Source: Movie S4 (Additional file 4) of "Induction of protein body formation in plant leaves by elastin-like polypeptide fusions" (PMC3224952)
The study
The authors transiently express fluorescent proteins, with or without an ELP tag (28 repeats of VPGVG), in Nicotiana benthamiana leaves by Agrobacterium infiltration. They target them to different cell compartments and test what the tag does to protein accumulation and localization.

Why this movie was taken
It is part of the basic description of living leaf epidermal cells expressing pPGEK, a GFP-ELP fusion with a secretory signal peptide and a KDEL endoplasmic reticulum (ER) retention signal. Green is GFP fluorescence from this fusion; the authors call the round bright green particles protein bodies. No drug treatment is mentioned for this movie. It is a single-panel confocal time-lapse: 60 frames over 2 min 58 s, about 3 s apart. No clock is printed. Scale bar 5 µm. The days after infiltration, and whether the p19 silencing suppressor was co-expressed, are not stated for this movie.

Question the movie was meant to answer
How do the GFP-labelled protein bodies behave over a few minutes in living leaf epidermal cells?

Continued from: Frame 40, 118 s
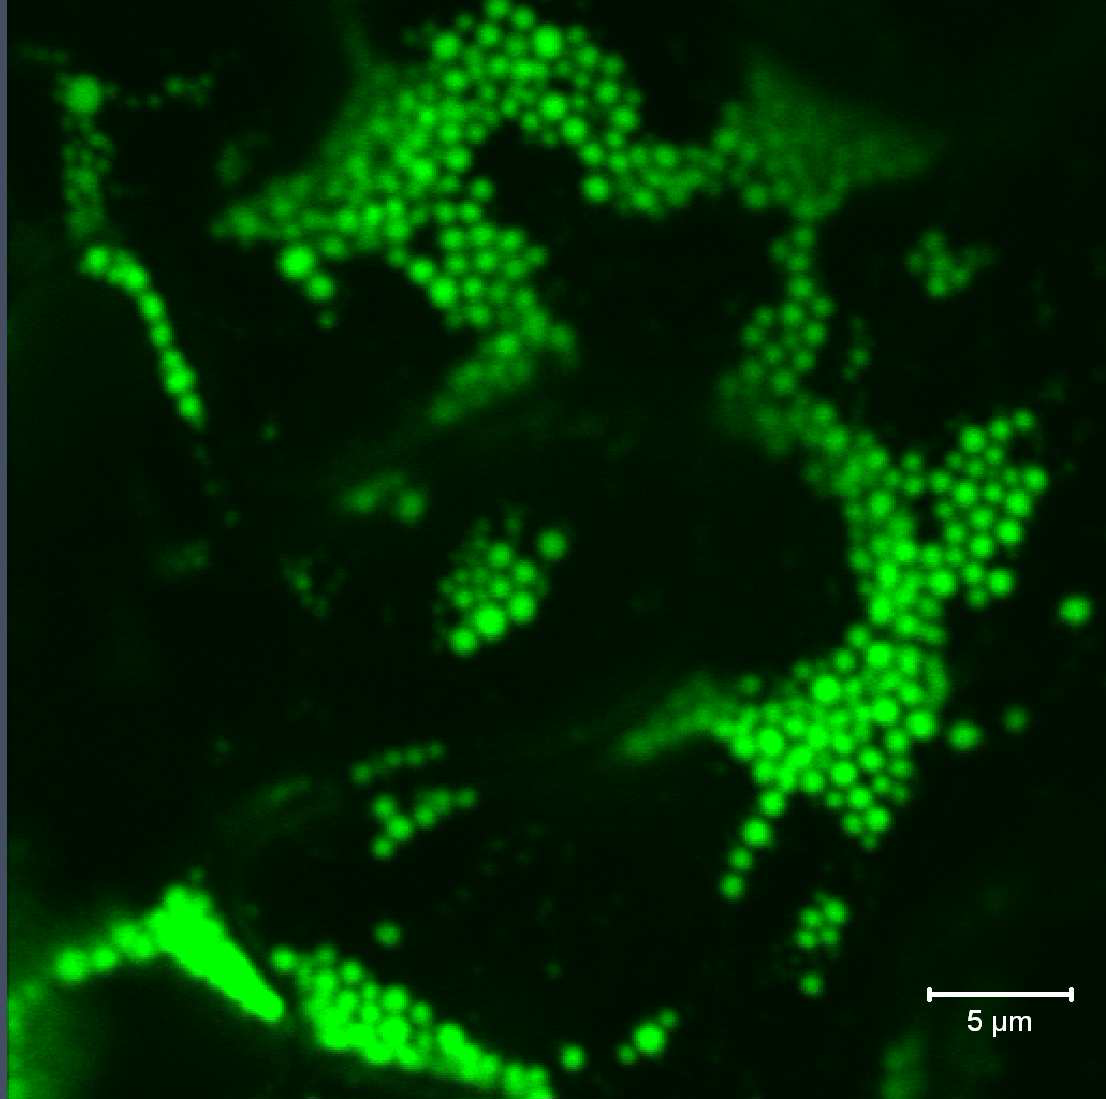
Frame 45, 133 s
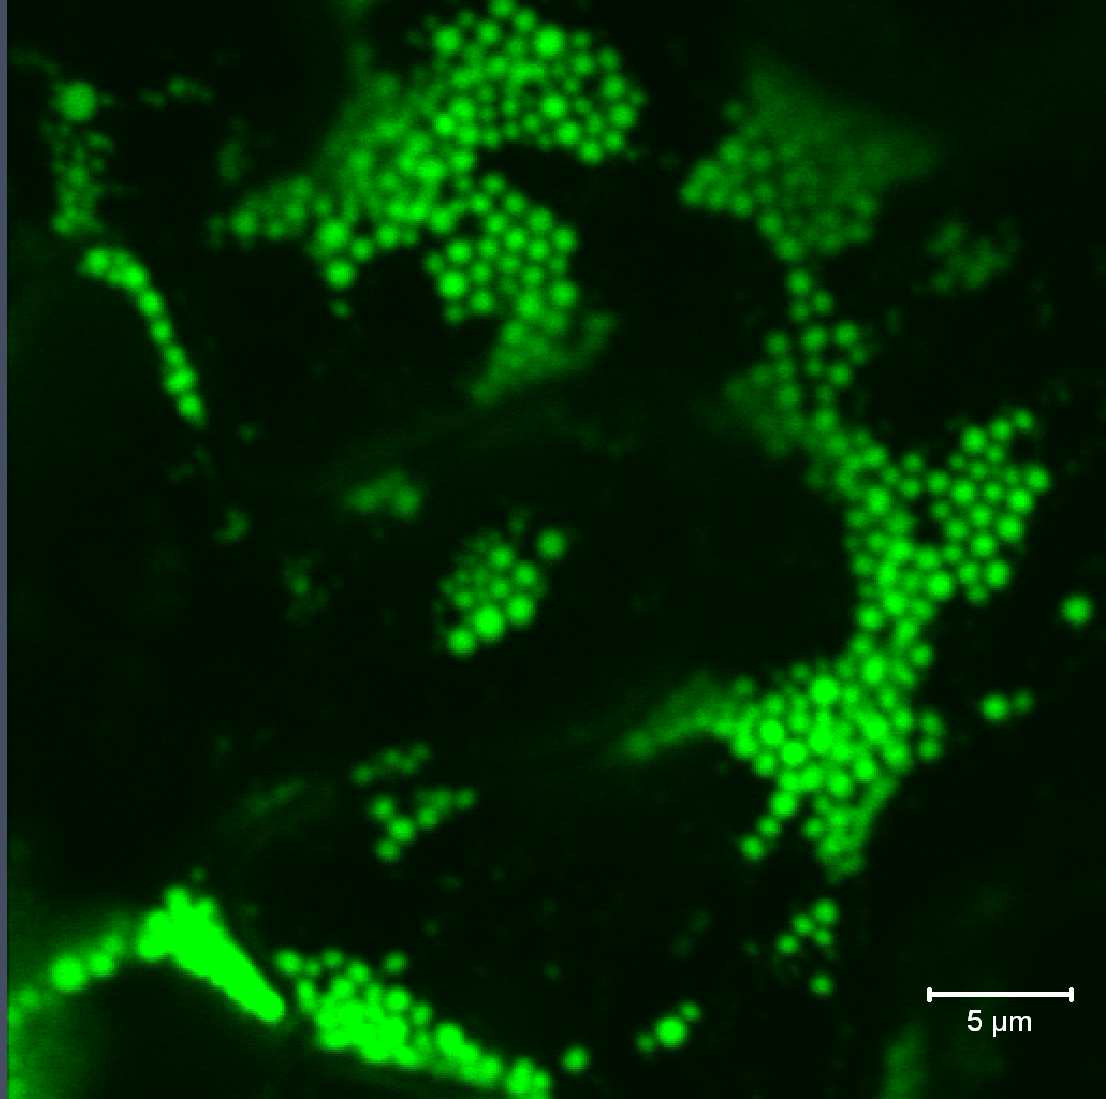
The upper right pool has now taken up much of the bridge that surged toward it, and the emptied link breaks. Its bodies drain into that pool by 121-124 s, leaving a thin, streaked strand that parts around 127-130 s. By 133 s the two ends stand almost 2 µm apart, each compact and rounded, as if strand tension had relaxed. The pool still connects to the hub through a sparser column, so it has switched neighbours rather than become isolated.

At 124 s, bodies between the arc and lower cluster blur into a curved streak, then reappear separately by 127 s along a fuller cluster edge. This suggests a brief, fast file, probably feeding back into the cluster by actin-myosin-driven flow, though 3 s sampling leaves its direction uncertain. The cluster's tail also shortens.

Below the hub, the remaining file retracts by over 1 µm while the neighbouring lobe extends, and the detached clump loosens. The central island stays parked, and crowded bodies still show no clear fusion.

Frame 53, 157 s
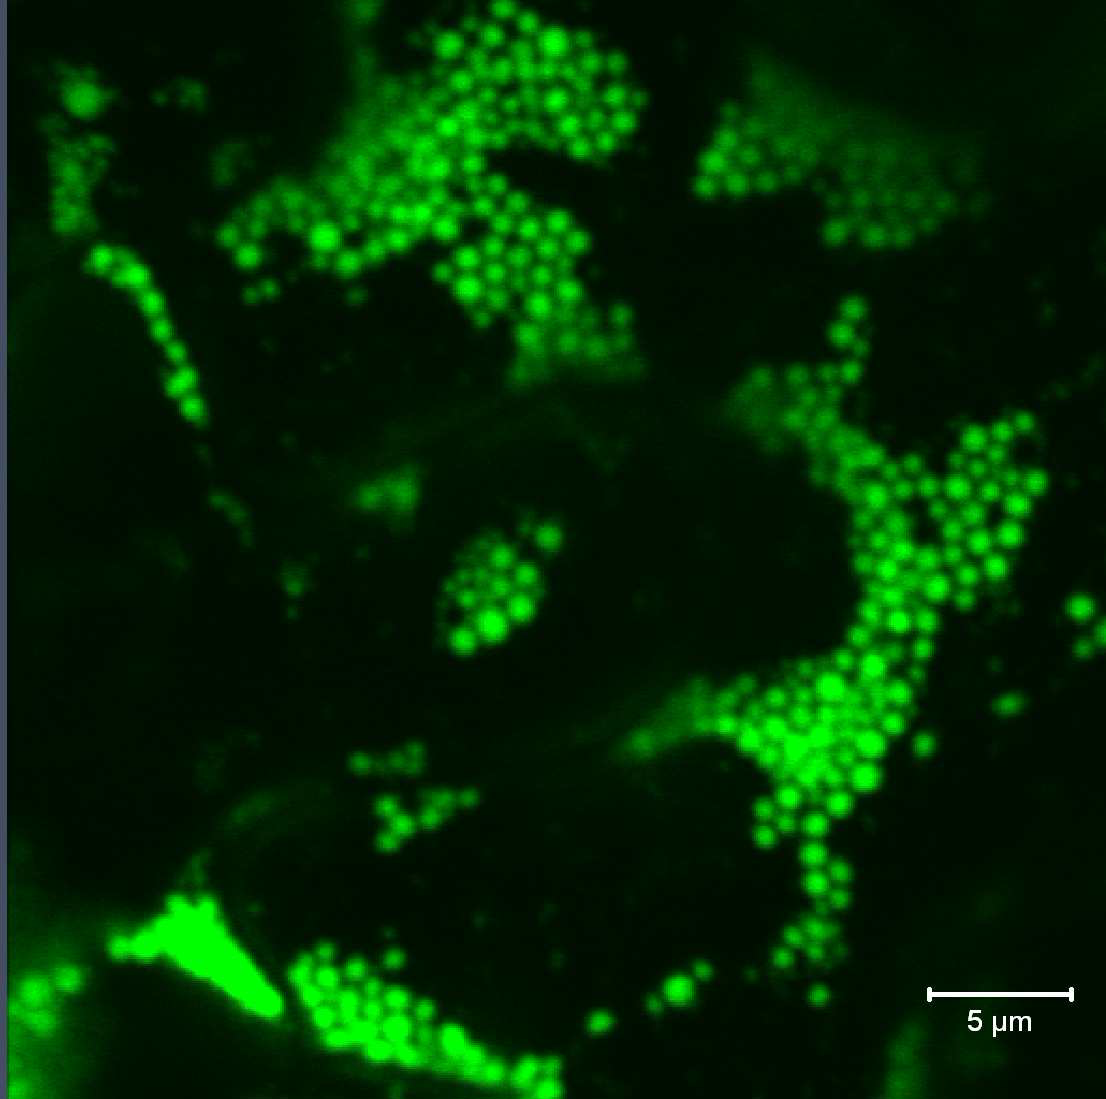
The upper right pool now loses its last visible link to the hub. The column holds until about 136 s, then parts by 142 s, leaving a short stub on the hub side while the pool's bodies shift away. The pool may not be truly cut off: in leaves with bright protein bodies, the ER joining them carries too little fluorescent protein to show beside them (PMC5425386), so a strand without bodies, or one out of focus, could still join the two.

Elsewhere the network reconnects: the lobe below the hub reaches the detached clump by about 136 s and stretches into a lasting file, while its neighbour, after extending briefly, withdraws. Beside the hub, bodies line up outward at 136-142 s. Some then advance to the lone body at roughly 0.5 µm/s, leaving two bodies behind. The lone body hardly moves, so transport is selective, probably reflecting local actin-myosin engagement or flow along a temporary strand.

The central island stays parked. Repeated crowding and separation still bring no clear fusion, perhaps because ER membrane keeps the bodies apart.

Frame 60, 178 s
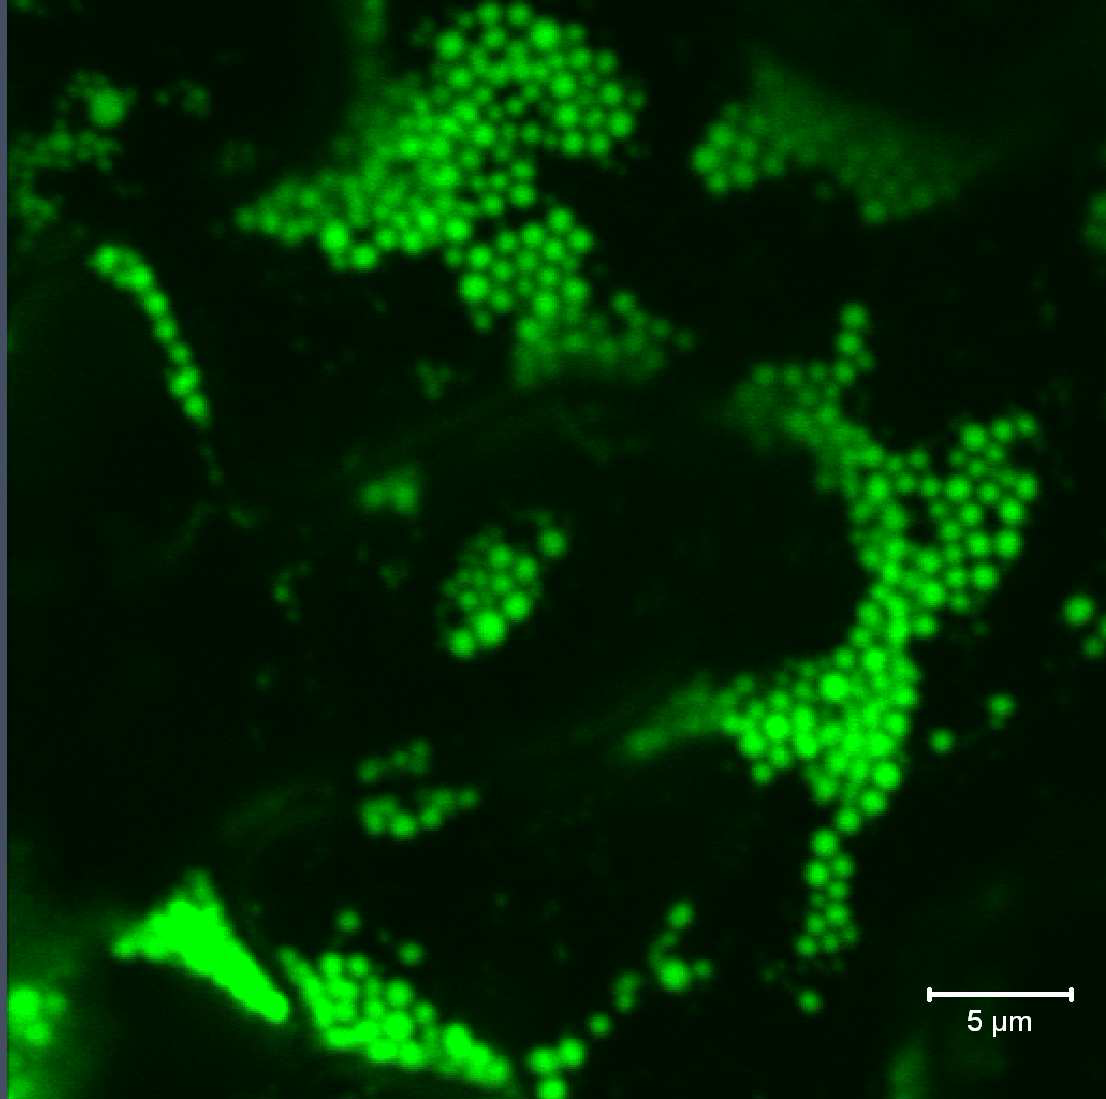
The cytoplasm opens two new beaded paths while the hub quietens. Bodies loose beside the arc's left lobe line up at about 163 s and, as a dim group, cross the dark space toward the lower cluster. They cover about 6 µm by 169 s, reaching 0.6-0.8 µm/s, then stop abruptly, still short of the cluster. So fast a run through a region that looks empty suggests a thin, unlabelled strand or layer crossing or overlying the vacuole, with actin-myosin pulling or flow briefly engaged along it. The lobe itself narrows.

Near the lower cell edge, bodies leave the tip of the edge cluster from about 163 s. A body parked between that cluster and a large isolated body sets off at about 166 s, passes the large body and, by 172-178 s, it and a few others are up to 2 µm beyond. The large body barely shifts, so neighbours on apparently the same path are not moved alike. A small gap parts the row from the cluster by 178 s.

The hub absorbs its stubby lower lobe by about 175 s, then tapers into the persistent file, perhaps under strand tension. The upper right pool stays visibly unlinked and the island remains parked. Bodies still show no clear fusion, and movement alone does not identify the motor.

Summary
Signal peptide and KDEL direct the GFP-ELP fusion to the ER, where ELP self-association probably condenses it into the hundreds of protein bodies already present at 0 s. Thin cytoplasm and strands around the vacuole confine these bodies, and ER and cytoplasm, probably moved by actin-myosin, carry them in local bursts.

By 24 s a patch below the hub had slid about 3.5 µm away from it, while a single body nearby moved toward it. By 45 s bodies left the arc's left lobe in file toward the lower cluster. A small group below the hub drew out into a beaded strand by 57-60 s. The column between the upper right pool and hub broke around 69-72 s, as a neighbouring bridge replaced it. The lower cluster surged into the arc at 91-97 s and drained further until about 109 s. The arc's bridge to the upper right pool broadened at 115-118 s and parted at 127-130 s; the pool's last visible link to the hub was gone by 142 s. At 163-169 s a dim group ran several µm across the dark space below the arc's left lobe, while another path formed near the lower edge. The central island stayed parked throughout.

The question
The protein bodies are mobile, but unevenly so. They travel singly, in files and as groups, stop and start, and repeatedly join and leave clusters, while some hardly move. The bodies and small groups that could be followed moved at roughly 0.2-0.9 µm/s, though blurred files may have been faster. Bodies touch without clear fusion.

The movie answers clearly that they move and regroup: compare 0, 45, 97, 133 and 178 s, with the parked island as a reference; parked structures across the field shift by no more than about 0.5 µm. It answers only partly on speed and fusion, because 3 s sampling and one focal plane prevent tracking most bodies. By itself it does not identify the motor or show whether bodies remain connected to the ER. Companion movies from the same study supply the motor evidence: bodies hold their places after latrunculin B or with a dominant-negative myosin XI-K tail. Later work found that ELP bodies are surrounded by ER membrane and exchange contents through the ER, and proposed that they move with it (PMC4876836).

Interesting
1. The central island keeps not only its place but nearly the same arrangement of its largest bodies from 0 to 178 s. Local anchoring, perhaps to cortical ER or actin, could explain this; so could a pocket of stagnant cytoplasm. The stability is clear, the cause a guess. Latrunculin B stops bodies generally, so it cannot separate these. Test: co-image ER, actin and another organelle, to see whether everything in the island is still or only the bodies.

2. Densely packed bodies stay distinct for three minutes, even when drawn into a strand. A stiff, gel-like core is an unlikely reason: in a companion movie, bleaching a small spot dims a whole large body evenly, and converting part of an ELP body converts all of it rapidly (PMC4876836). ER membrane around each body is the better explanation. I am fairly confident that fusion is rare here, less so that membrane is what prevents it. Test: follow an ER membrane marker between two touching bodies over a longer time.

3. A gap about 1 µm wide persists in the hub's upper right part throughout the movie, although bodies shift around it. An unlabelled organelle or a small vacuolar passage could exclude them. I am moderately sure that it is one persistent structure. Test: z-stacks with mitochondrial, plastid and tonoplast markers.

